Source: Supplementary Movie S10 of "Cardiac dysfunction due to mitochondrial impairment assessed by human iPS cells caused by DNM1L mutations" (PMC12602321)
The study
The authors made human induced pluripotent stem cells from two children with missense mutations in DNM1L, which encodes the mitochondrial fission protein Drp1, turned them into cardiomyocytes, and compared these with cardiomyocytes from a healthy control line.

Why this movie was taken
It is one of 15 movies of beating cardiomyocytes, apparently three lines (control, patient 1, patient 2) in five conditions: before drug, then isoproterenol, a drug used to induce tachycardia, at 0.03, 0.1, 0.3 and 1.0 µM (5 min at each dose before filming). The individual movies are not labelled, so the line and dose here are unsure; if ordered by line, this would be patient 1 at 1.0 µM. It is a single-panel phase-contrast view with no fluorescent marker, 4× objective. Recordings were 10 s at 150 frames/s; this file has 300 frames, about 211 distinct, with no printed clock, so its playback speed is unsure. Scale bar 200 µm.

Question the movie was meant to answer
How do the cells in this culture contract and relax, and how fast and how regularly do they beat?

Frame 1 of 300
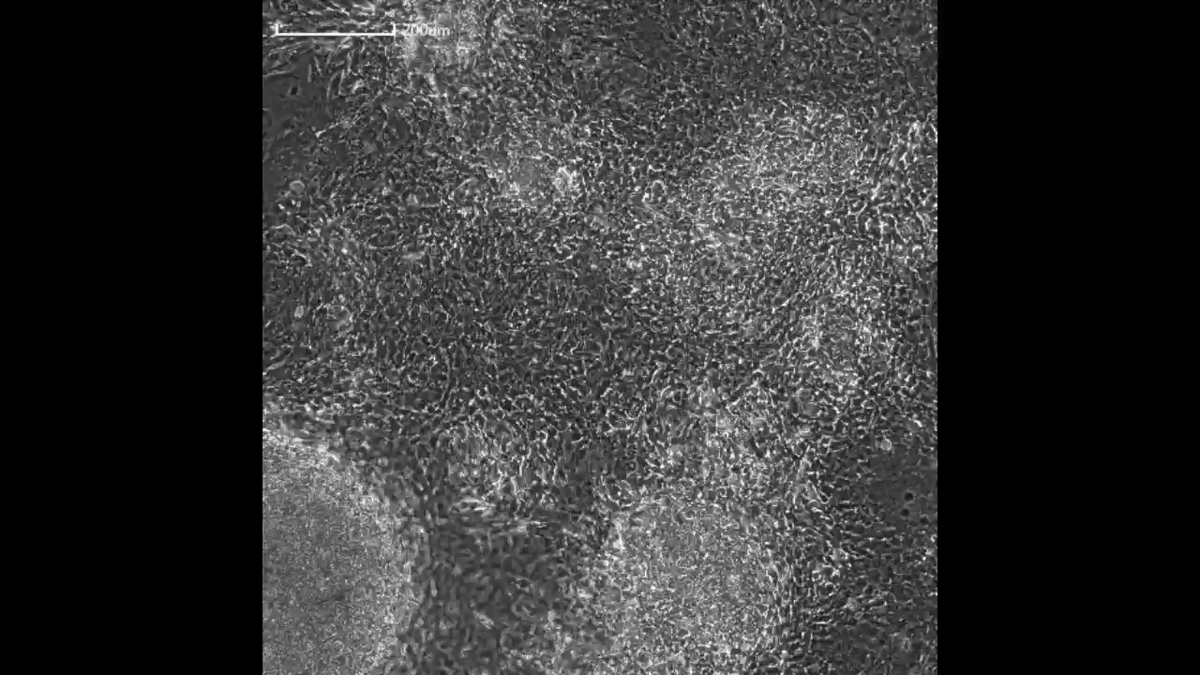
The culture is a near-continuous sheet of iPSC-derived cardiomyocytes, packed closely enough to work as one tissue. Between dark fields of flat cells lie thicker, finely granular mounds, including a sharply bounded dome, probably dense multilayered aggregates. A band of aligned, elongated cells stretches between two mounds and may be under tension; stromal cells could be mixed in, since phase contrast cannot tell cell types apart.

In such sheets, pacemaker-like cells depolarise spontaneously and gap junctions spread the action potential. Calcium enters through L-type channels, releases more from the sarcoplasmic reticulum and engages the sarcomeres; SERCA and Na⁺/Ca²⁺ exchange then clear it so the cells relax. Isoproterenol, through β-adrenergic receptors, cAMP and PKA, normally quickens the pacemaker, the calcium cycle and relaxation. Each step costs ATP, so the experiment asks whether faulty Drp1, which should leave mitochondria over-fused and perhaps poorly placed or less efficient, limits beating under that demand. The mitochondria themselves are not resolved here.

At this moment the sheet is intact and attached, with few rounded cells to suggest widespread death. One still cannot show whether it is contracted or resting; rate and regularity must come from how the cells move, and line and dose remain uncertain.

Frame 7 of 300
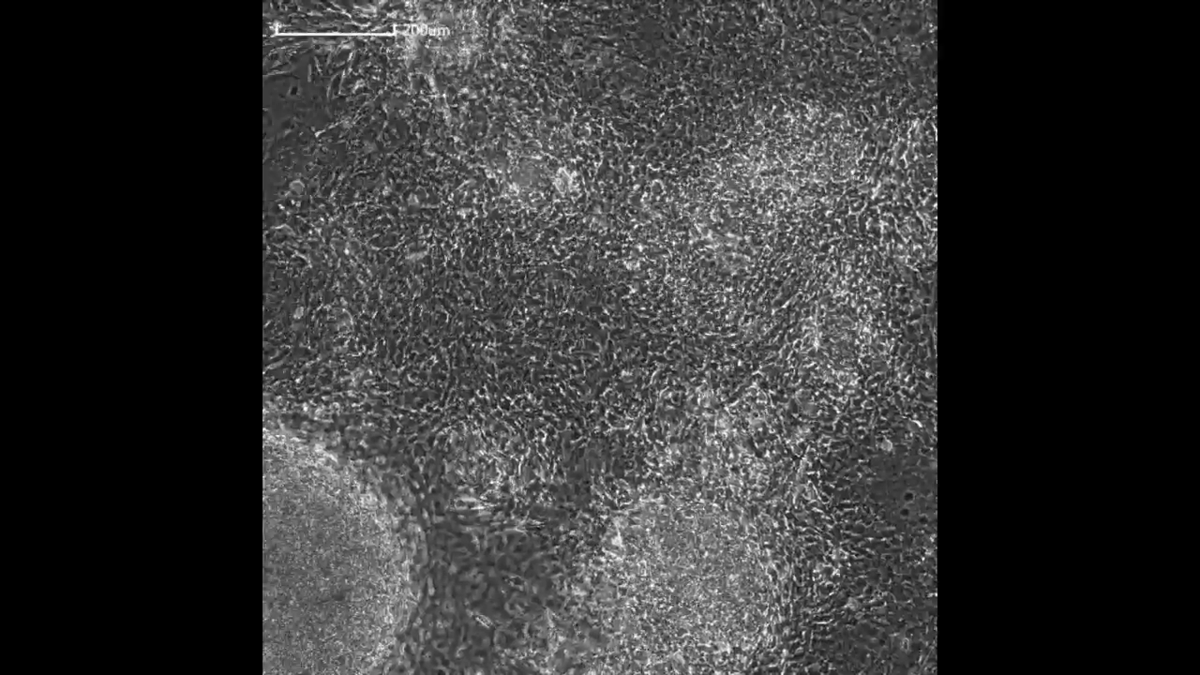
The cardiomyocytes begin a beat and reach almost full shortening. They are still in frames 1 and 2, then at frame 3 the flat cells between the dome and the neighbouring mound are pulled about 2 µm toward the mound, and by frame 7 they have swung about 10 µm toward the dome. The aligned band and the mound's near margin follow by about 5 µm. Most of the sheet joins in, moving 2-5 µm in directions that differ from place to place, so this is tissue contraction and not stage drift; the dome's core barely moves.

Starting from stillness, the stroke is most probably shortening, as calcium binds troponin and sarcomeres pull on neighbours through cell junctions. The reversal suggests a brief tug-of-war, in which tissue on the mound side pulls first and is then outpulled from the dome side. The gap cells move furthest but may be dragged, since the mound's flank stretches while tissue at the dome's rim is compressed. One beat gives no rate, regularity or effect of isoproterenol.

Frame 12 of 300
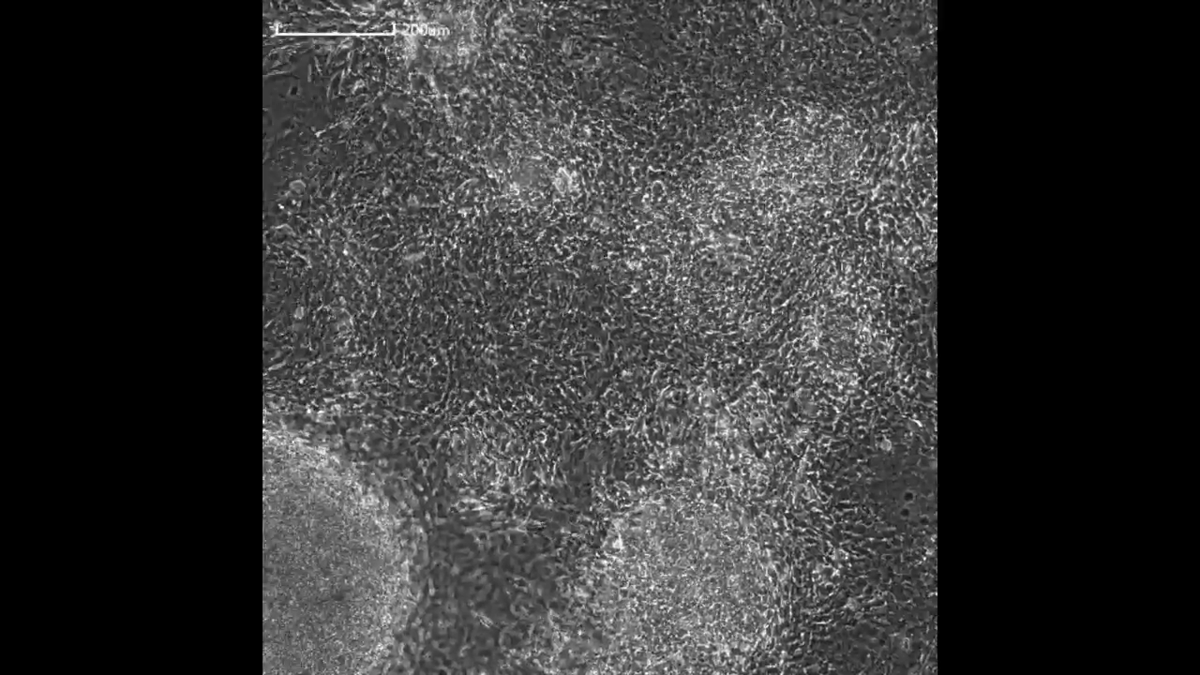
The cardiomyocytes pass their peak and relax. The flat cells between dome and mound stay near their furthest point, close to the dome, until about frame 9, then spring back, so that by frame 12 about three quarters of their 10 µm excursion has been recovered. The aligned band and the mound margin return more gradually and are about half way back. The far side of the sheet had already started to recover before the gap did.

Recoil follows as SERCA and Na⁺/Ca²⁺ exchange lower cytosolic calcium, cross-bridges detach, and stretched neighbours and matrix pull the tissue back. The peak is held for only about 0.1 s if the file plays in real time, so neither a sustained contraction nor rest describes this interval. The differing return times suggest that regions relax out of step, either because their calcium falls at different times or because stiff neighbours hold some of them longer.

The return confirms that the first stroke was shortening, but one beat gives no interval and no evidence about regularity or mitochondrial energy supply.

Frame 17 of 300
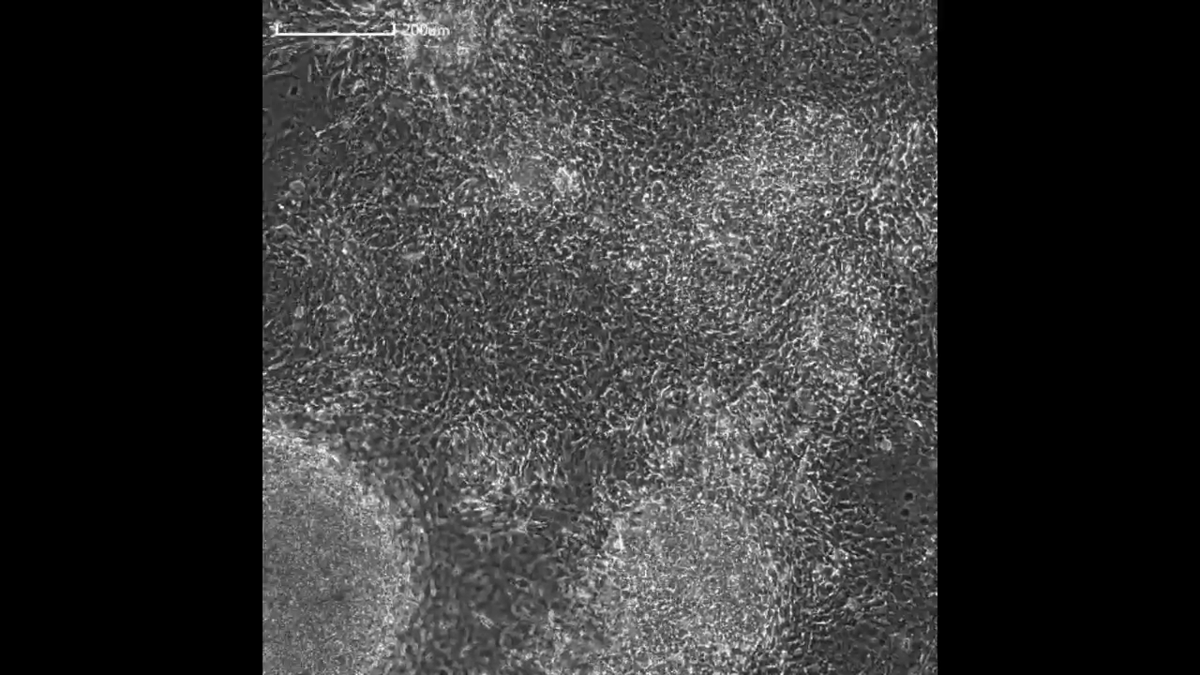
The cardiomyocytes finish relaxing and come to rest. The last 2 µm or so of displacement in the flat cells, the aligned band, the dome rim and the mound margin fades in a decelerating tail, under 1 µm by frame 14 and too small to measure by frame 17. The tissue is back close to where it stood before the beat.

A slowing tail like this fits the end of calcium removal, when the last cross-bridges let go and elastic neighbours ease the tissue into its resting shape. From first movement to rest the beat takes about 14 frames, just under 0.5 s if the file plays in real time, and the return is essentially complete, so no residual shortening is seen after this beat. The cells have probably entered diastole, with pacemaker-like cells drifting toward threshold. Rate and regularity still await a second beat.

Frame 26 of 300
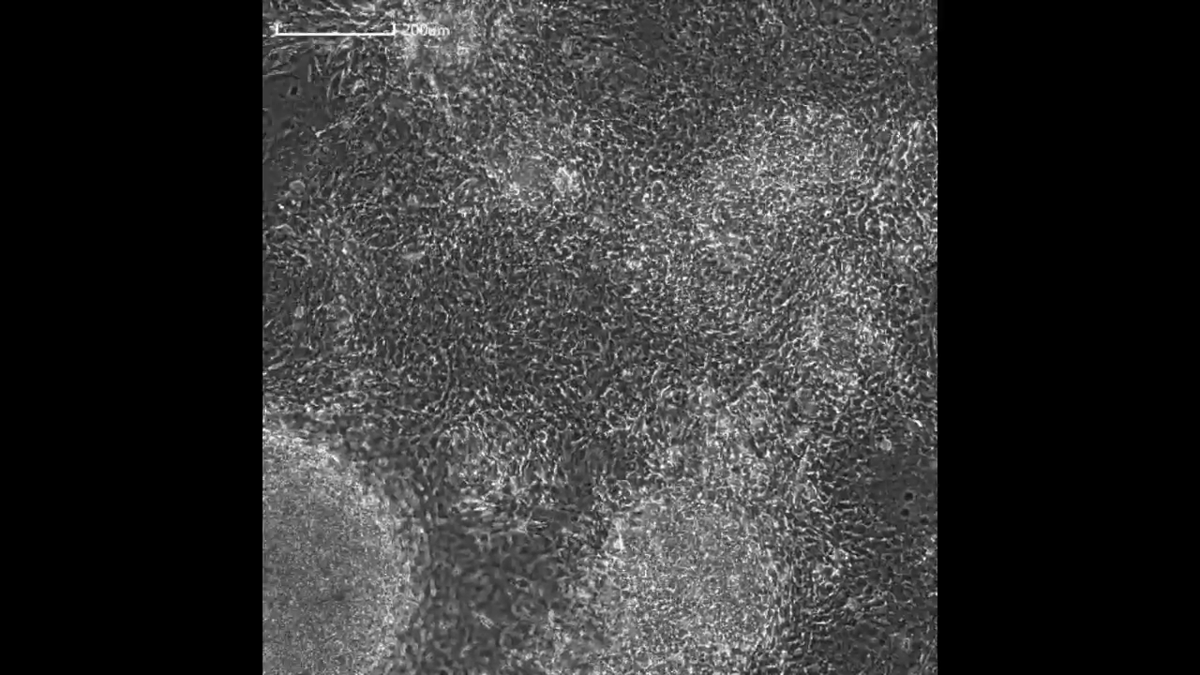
The cardiomyocytes are in diastole. The dome rim, the facing mound margin, the flat cells between them and the far side of the sheet all hold their resting places, with only a trace of change along the edge of the sheet away from the dome at frame 26, possibly the first sign of the next beat.

Since the tissue has just been seen to shorten and recoil, this stillness is rest and not held contraction: calcium is low, cross-bridges are largely detached, and pacemaker-like cells are drifting toward threshold. Rest has lasted about 10 frames, roughly 0.3 s if playback is real time. Part of the stillness consists of repeated video frames, so movement below a micrometre could be missed, but a full beat could not be hidden. One rest period cannot establish rate or regularity, or implicate Drp1.

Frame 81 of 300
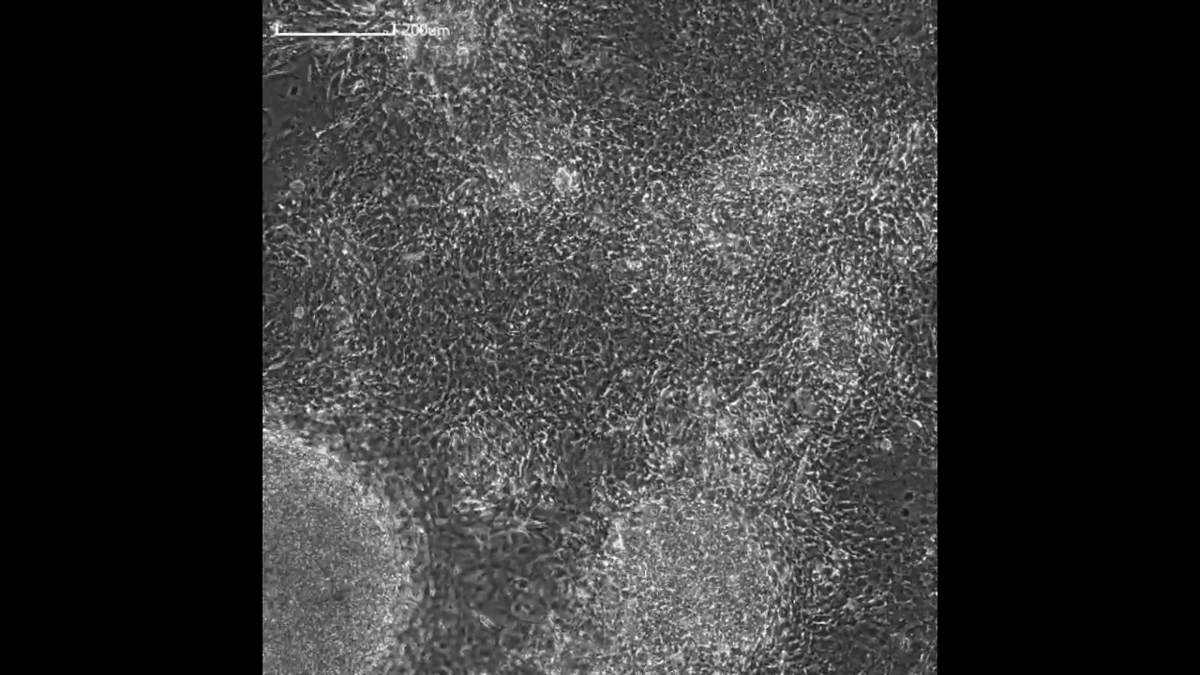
The cardiomyocytes complete three beats, with movement starting near frames 27, 48 and 70. Each time the flat cells between dome and mound swing about 10 µm toward the dome, the aligned band and mound margin about 5 µm, and most of the sheet 2-5 µm. In the second and third beats the gap cells are first tugged about 2 µm toward the mound, as in the first, so the regions probably activate and pull in the same order. The size and pattern of movement barely change from beat to beat, as expected if a similar calcium release engages much the same sarcomeres.

The beats are 21-24 frames apart, about 0.7-0.8 s or near 80 per minute if playback is real time. After the first two the tissue returns fully to rest; at frame 81 the third is in the tail of its recoil, with about 1 µm left to recover. The tissue sustains this work without detachment. The gap cells look crisper, but this follows video quality and not cell height. Neither result isolates isoproterenol or Drp1.

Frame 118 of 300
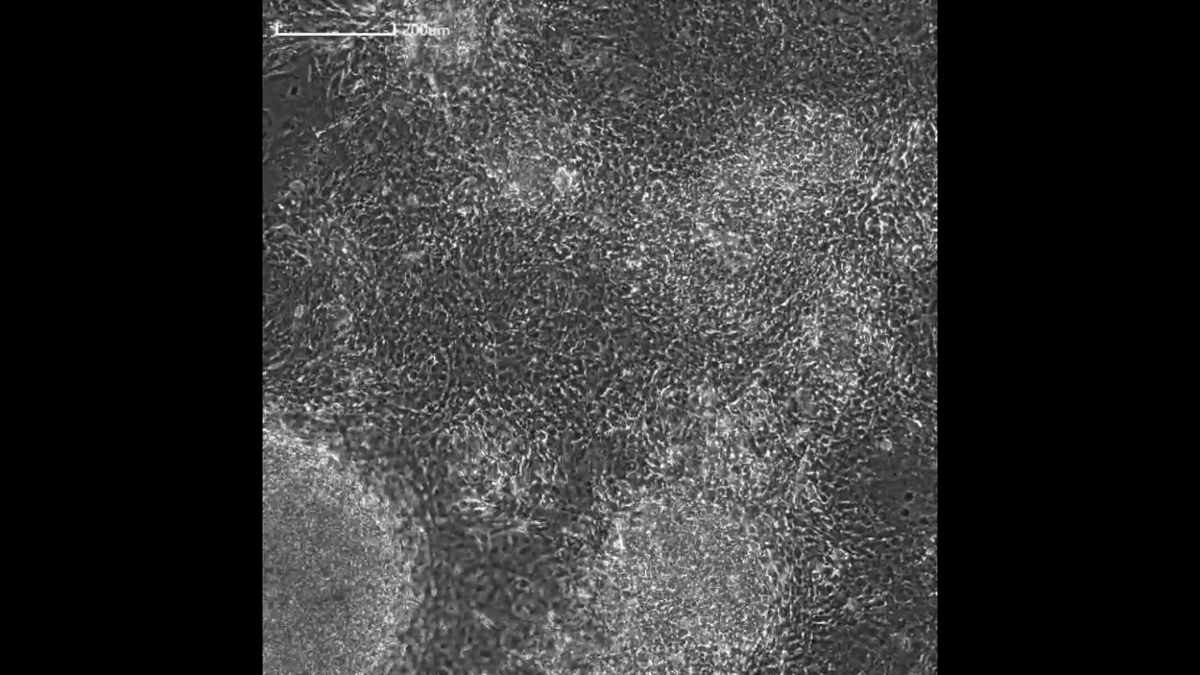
The cardiomyocytes rest, beat once, recover and begin to stir again. Movement starts at frame 92 along the edge of the sheet away from the dome and takes in the whole field by frame 93, so the excitation probably arrives from that side. The flat cells beside the dome peak near frame 98, about 10 µm from rest, and the granular cluster moves about 4 µm. Recoil is only about 60% done in the flat cells at frame 101 and is nearly complete by 105. The sheet then stays still until frame 117.

The tissue regains its resting shape, so calcium is probably cleared and cross-bridges detach well before the next beat, with stretched neighbours and matrix aiding recoil. At real-time playback, displacement lasts about 0.4 s and rest about another 0.4 s.

At frame 118 the next beat begins. It comes 25-26 frames after this one, a little later than the usual 21-24, and its first movement lies across the upper and central sheet and not along the far edge. A different group of cells may be leading it. The softer look of the gap cells is image quality.

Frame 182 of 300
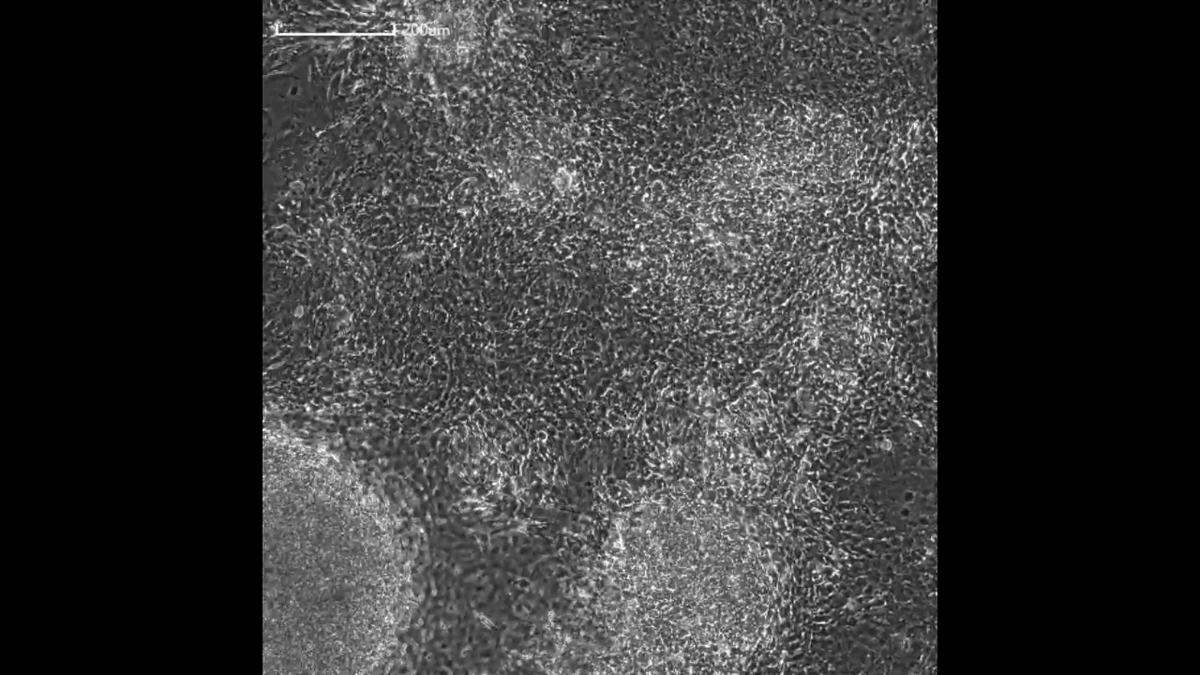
The cardiomyocytes beat twice and then pause. The first beat, already under way at frame 118, carries the flat cells straight toward the dome without the usual brief tug toward the mound, and it spreads from the upper and central sheet. The next starts at frame 141 and has the usual tug again. Both move the gap cells about 10 µm and relax fully. A switch in the leading pacemaker site for one beat would explain the different pattern; a changed conduction path could too.

After the second beat relaxes, near frame 155, the sheet stays at rest until frame 181, about 0.9 s if playback is real time. A beat expected near frames 163-165 does not come: no region shows a stroke, and a beat of the usual size could not be missed. The pacemaker-like cells may have failed to reach threshold, or the impulse may have failed to spread. Movement can show the missing contraction but not which of these caused it.

At frame 182 the upper and central sheet moves first, as it did at 118, so the beat that ends the pause probably starts from the same alternative site. Resting positions are unchanged, which argues against contracture on this timescale.

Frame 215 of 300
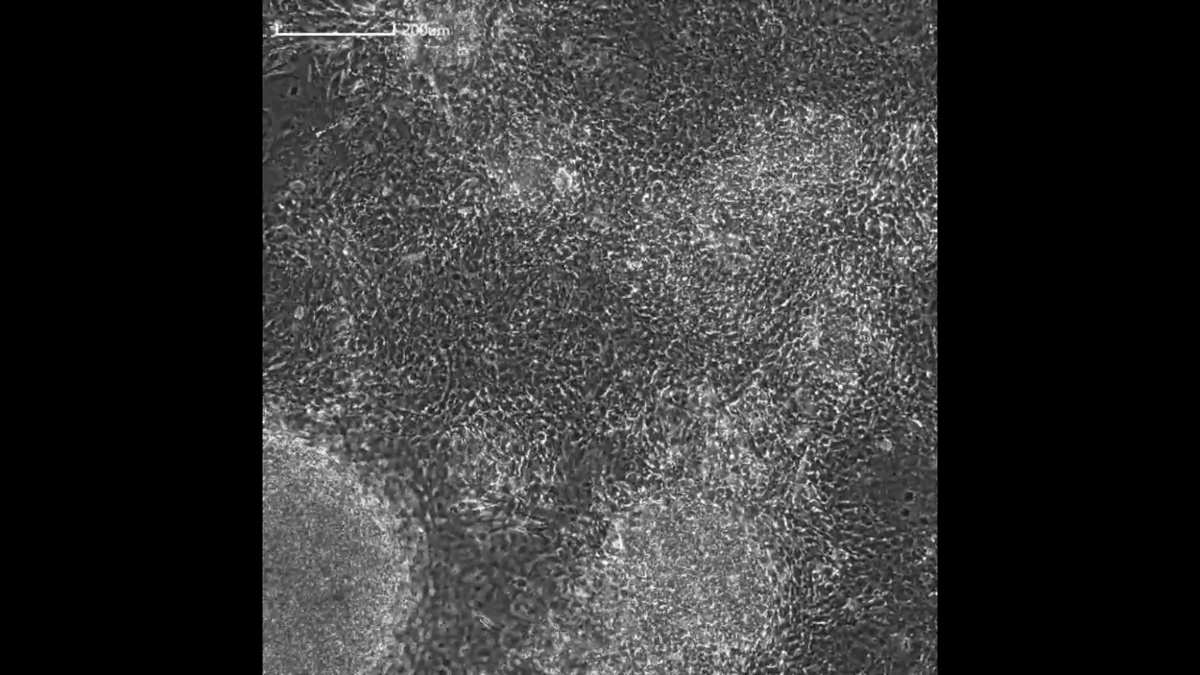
The cardiomyocytes end their pause and return to regular beating. The beat starting at frame 182 leads from the upper and central sheet and draws the flat cells directly toward the dome, about 10 µm by frame 186-187, then relaxes by about frame 195. After a rest of about 10 frames a second beat starts at 206. This one shows the usual brief tug toward the mound before the swing to the dome, peaks near 211, and at frame 215 is already about 70% recovered in the gap.

The long interval, about 41 frames or 1.4 s in real time, is thus ended by a beat with the alternative activation pattern, and the next comes after the ordinary 23-24 frames with the ordinary pattern. An escape beat would behave this way: the usual pacemaker region fails to drive the sheet, a second region eventually fires, and the first then resumes. This is inferred from movement; voltage was not recorded.

The beat after the pause is no larger than the others, so the longer rest does not visibly strengthen shortening here. There is no sign of fatigue or contracture. Neither a drug response nor a Drp1 effect can be read from this culture alone.

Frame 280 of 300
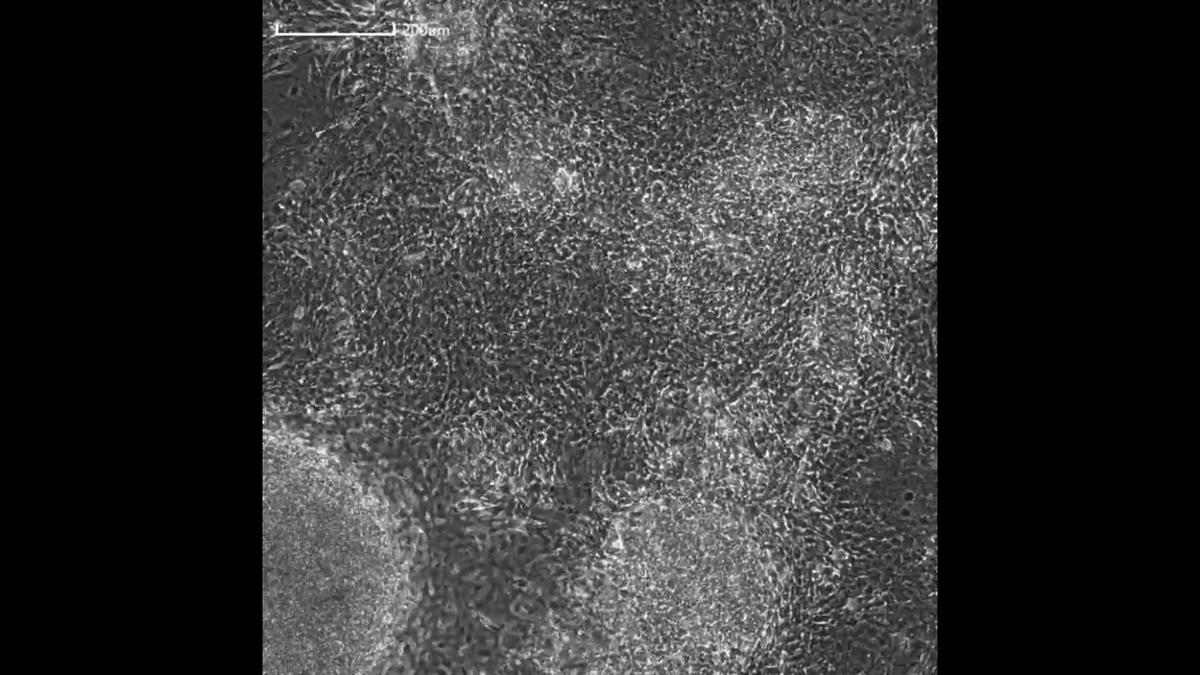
The cardiomyocytes keep a regular rhythm and are relaxing from a beat at frame 280. After the previous beat finishes its recoil near frame 219, new beats start at 228, 250 and 271. Each begins with the brief tug toward the mound, carries the flat cells about 10 µm toward the dome within about 5 frames, and recoils. At frame 280 the gap cells have come back about 70% of the way, so the displacement seen then is a beat ending.

Intervals of 21-22 frames give about 80 per minute if playback is real time, so the rhythm has settled after the pause and its activation pattern is constant, as if one pacemaker region leads again. Most of the shortening takes about 0.1 s and most of the recoil slightly under 0.2 s, so calcium removal and cross-bridge detachment are prompt, and rest of about 0.3 s follows.

Peak displacement and resting position do not drift across these beats. The tissue therefore meets its energy needs over these seconds. If isoproterenol is present this rate may reflect it, but this recording alone has no pre-drug rate to compare with.

